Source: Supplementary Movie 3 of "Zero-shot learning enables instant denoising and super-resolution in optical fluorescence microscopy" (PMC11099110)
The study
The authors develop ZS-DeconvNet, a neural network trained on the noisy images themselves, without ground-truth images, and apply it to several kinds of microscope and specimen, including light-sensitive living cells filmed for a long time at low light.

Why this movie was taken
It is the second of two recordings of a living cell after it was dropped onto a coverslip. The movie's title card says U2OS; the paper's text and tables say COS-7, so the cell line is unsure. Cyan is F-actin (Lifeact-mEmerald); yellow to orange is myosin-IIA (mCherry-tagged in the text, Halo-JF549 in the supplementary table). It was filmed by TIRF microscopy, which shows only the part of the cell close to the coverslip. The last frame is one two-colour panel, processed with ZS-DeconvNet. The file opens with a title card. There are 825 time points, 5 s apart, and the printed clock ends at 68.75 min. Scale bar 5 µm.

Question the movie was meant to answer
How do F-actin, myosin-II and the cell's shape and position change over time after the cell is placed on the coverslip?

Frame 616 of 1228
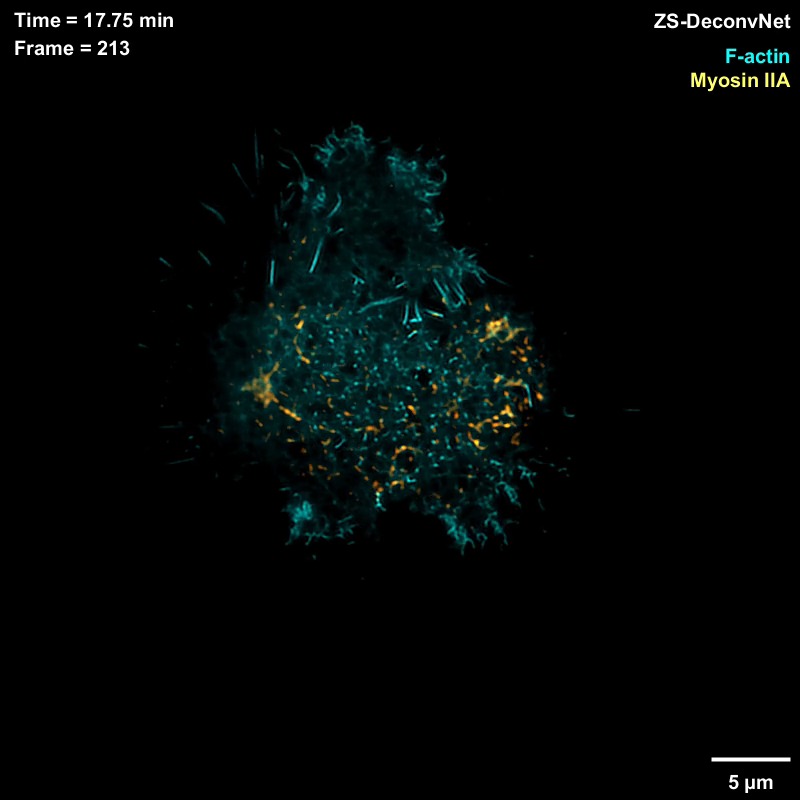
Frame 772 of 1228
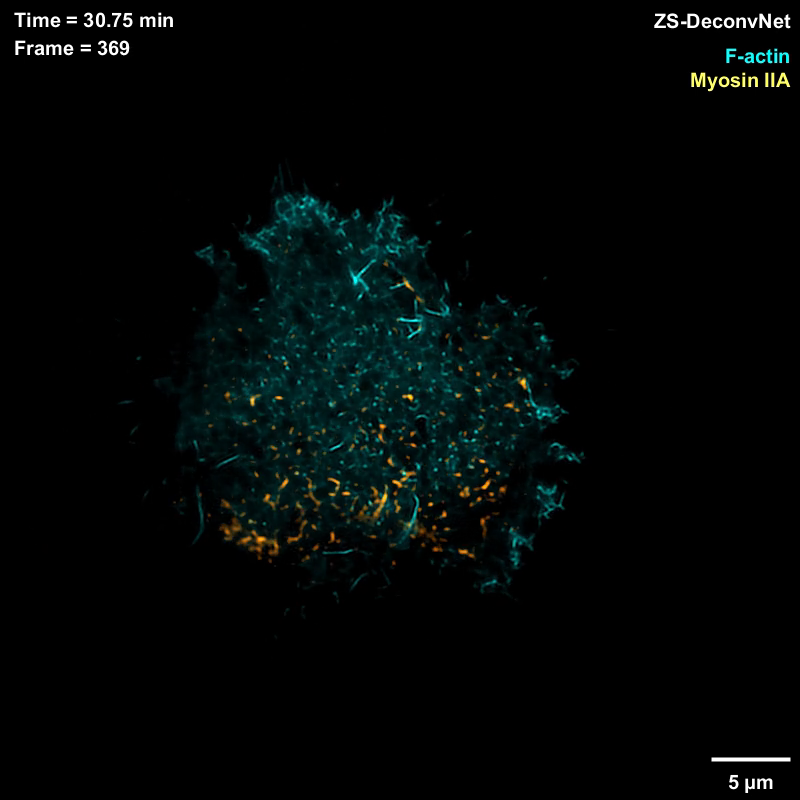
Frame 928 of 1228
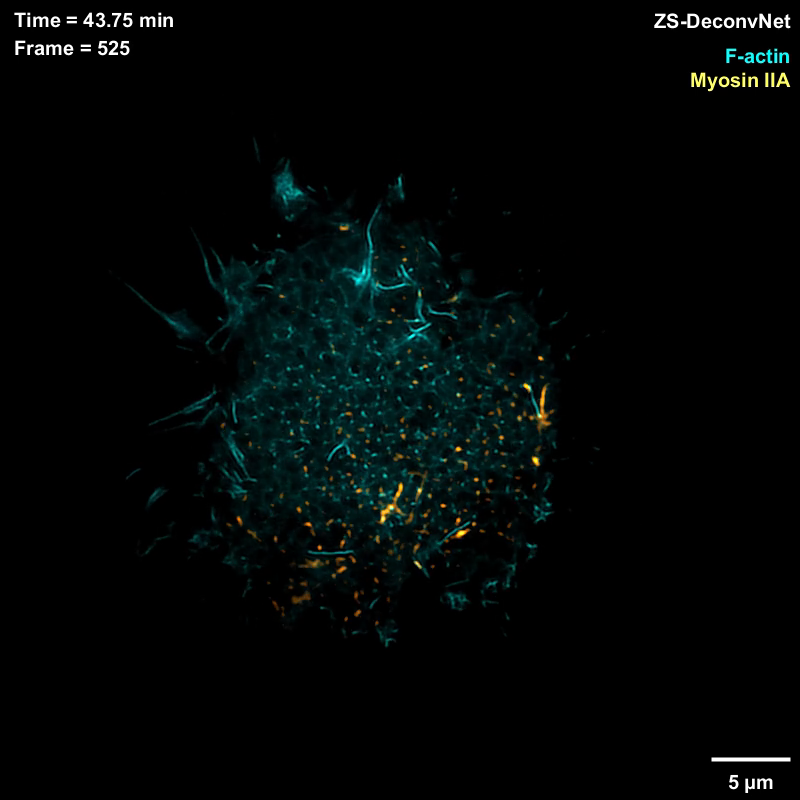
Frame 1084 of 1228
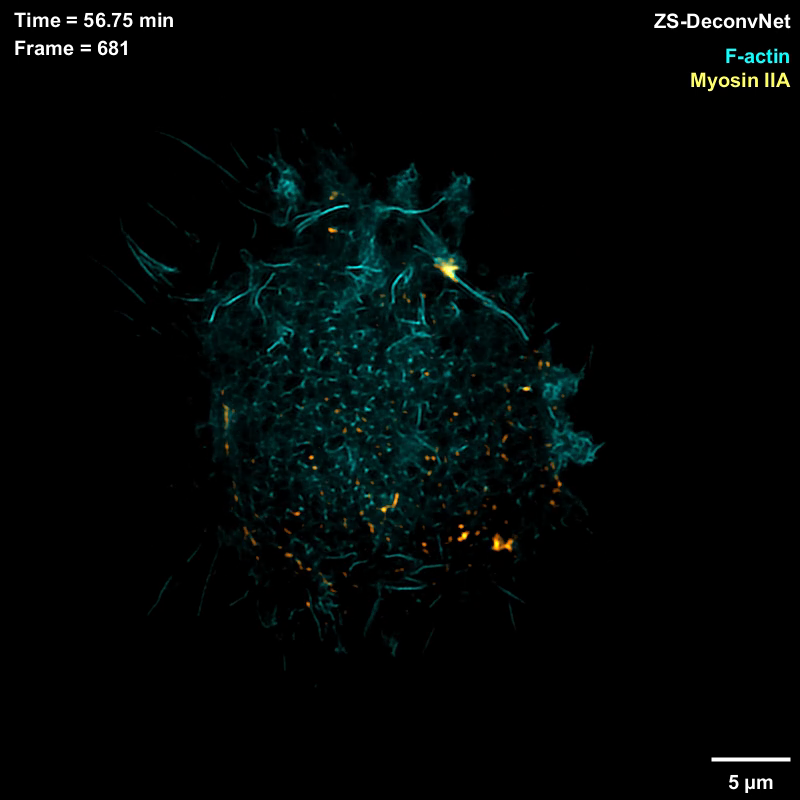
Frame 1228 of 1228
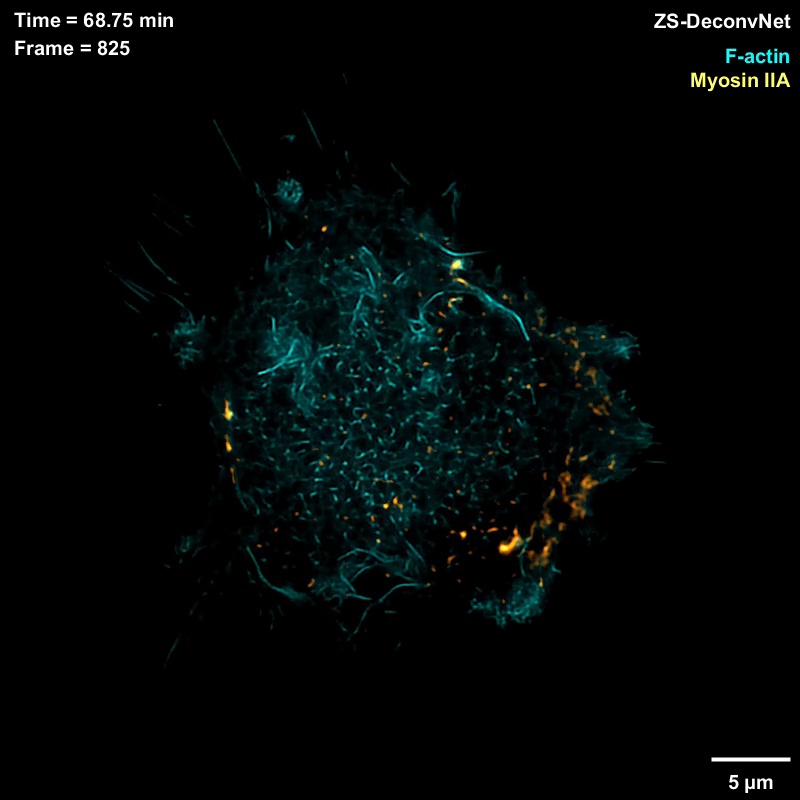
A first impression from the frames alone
An F-actin tuft recurs at one spot on the glass through a whole protrusion-withdrawal cycle. F-actin spikes or a rounded tuft lie at nearly the same substrate position in many views from 22 to 68.75 min. A broad fan grew over this region by 51-54 min and broke up, after which a compact tuft was again at the old spot. The summary notes rounded tufts only at the end, as possible remnants or podosome-like structures. Recurrence at one place suggests adhesive memory: a residual contact that re-nucleates actin and guides the next fan. Whether it persisted unbroken, and whether it stays joined to the body, is not established.

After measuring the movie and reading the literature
One actin foothold outlasts a cell edge's withdrawal
In one cell, a small actin spike stayed at one spot on the glass after the edge pulled back and was taken up again when the edge returned, while all 11 comparable left-behind actin patches faded first.

Tests that the idea needs but that cannot be run come first. Adhesion, membrane and collagen were not labelled, so whether this site is an adhesion, stays joined to the body, or marks a sticky patch is untested. The claim that it guides later protrusions was tested and not found.

What is seen is one foothold in one cell. The first protrusion left a cluster of actin spikes at the upper left, and the body then withdrew. The cluster thinned to one spike, 2-3 µm from the body at its faintest. From 17 min to the end, none of 208 frames, sampled every 15 s, lacks actin there. After the edge returned, actin at this place stayed within about half a micrometre sideways and 0.8 µm in depth. It is the most continuously occupied margin site, 86% of frames against 58% for the next and at most 63% when epochs are rotated at random. The pattern remodels over minutes, so it is not debris. It lies 7 µm, not 10 µm, from the V-shaped bundle.

It is also the exception. Of 12 left-behind patches over which the edge returned after at least 5 min, only this one was never empty; the edge came back over the other 11 as well. A surviving spike is therefore not required for return. Across the margin, persistent spots did not raise the chance of a later advance (7.3% against 5.9%, p=0.27), although planted guidance in 5% of advances was detectable. The fan that grew from an actin patch including the tuft is one event. The edge's pause here ranks second of 72 bearings with one measure but 35th with a coarser mask, and the tuft itself counts as edge.

The spike appeared to lengthen at 28.25-29.0 min, before contact at 29.25-30.25 min. The edge was already approaching, and the amount depends on threshold. A faint dot at the spot at 4.5-5.0 min, before the first protrusion, keeps a glass feature possible.

The likeliest account, at about 65%, is an attached filopodium or retraction fibre built back into the returning edge. This principle is known: cells reuse integrin scaffolds in their own retraction fibres, and edges pause at filopodial adhesions. What remains is an hour-long actin record of one such site and a possible early regrowth. The paper does not mention it in the passages read; its figure of this cell stops at 19.25 min. Raw images end at 2.67 min, so the faintest frames rest on processed data. Movie 2 is too short to test repetition. A membrane label with paxillin or integrin, on a uniform ligand, would decide it.

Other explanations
1. Sticky spot on the glass or uneven collagen (about 20%, raised after). For: one site in one cell, and a faint dot there at 4.5-5.0 min, before the first protrusion. Against: that dot then vanished for over 10 min. Needs a ligand image.
2. Ordinary edge actin at a radius where the edge often stops, with one spike surviving by chance (about 12%). For: 11 of 12 others lapsed and the edge still returned. Against: residence exceeds the rotated null, though that null also rewards simple persistence and the site was chosen because it stood out.
3. Podosome or rosette for the whole hour (under 3%). Ring-like only at about 67.75-68.75 min; spikes and U-shaped bundles before.
4. Dead debris: rejected; it thins, regrows and remodels. Turnover is only moderately faster than at the V-shaped bundle.
5. Processing artefact or drift (under 3%). Raw TIRF is shown only to 2.67 min, and the method can over-weaken dim structures.

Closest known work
NEAREST: PMC10920918 (opened): a cell respreading over its own, still connected retraction fibre recruits paxillin onto the integrin β5 scaffold there (Fig. 6b, Movie 3; 15 adhesions, 3 experiments). Same: a retained fibre is reused by a returning edge. Left over here: F-actin followed every 15 s at one site for about 50 min, and possible lengthening of the spike shortly before contact.
PMC4167701 (opened): edges overrun filopodial β3-integrin adhesions and pause at their distal end; cycles of tens of seconds.
PMC7614879 (opened): retraction fibres guide respreading after mitosis.
PMC8257581 (opened): deposited matrix footprints guide migration over hours.
PMC5651867 (opened): repeated myosin-X-driven filopodial elongation in COS-7 cells on collagen.
PMC5765046 (opened): podosome rosettes 5-20 µm across, larger than this tuft.

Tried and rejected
Drift and duplicate frames: not the cause. Debris: rejected. Guidance of advances: not found, with a working positive control. Generality of unbroken persistence: 1 of 12. My earlier statements that the spot was empty before 16 min, and that the spike joined the edge only at 30.25 min, were too strong and are corrected. Edge steadiness depends on the mask.

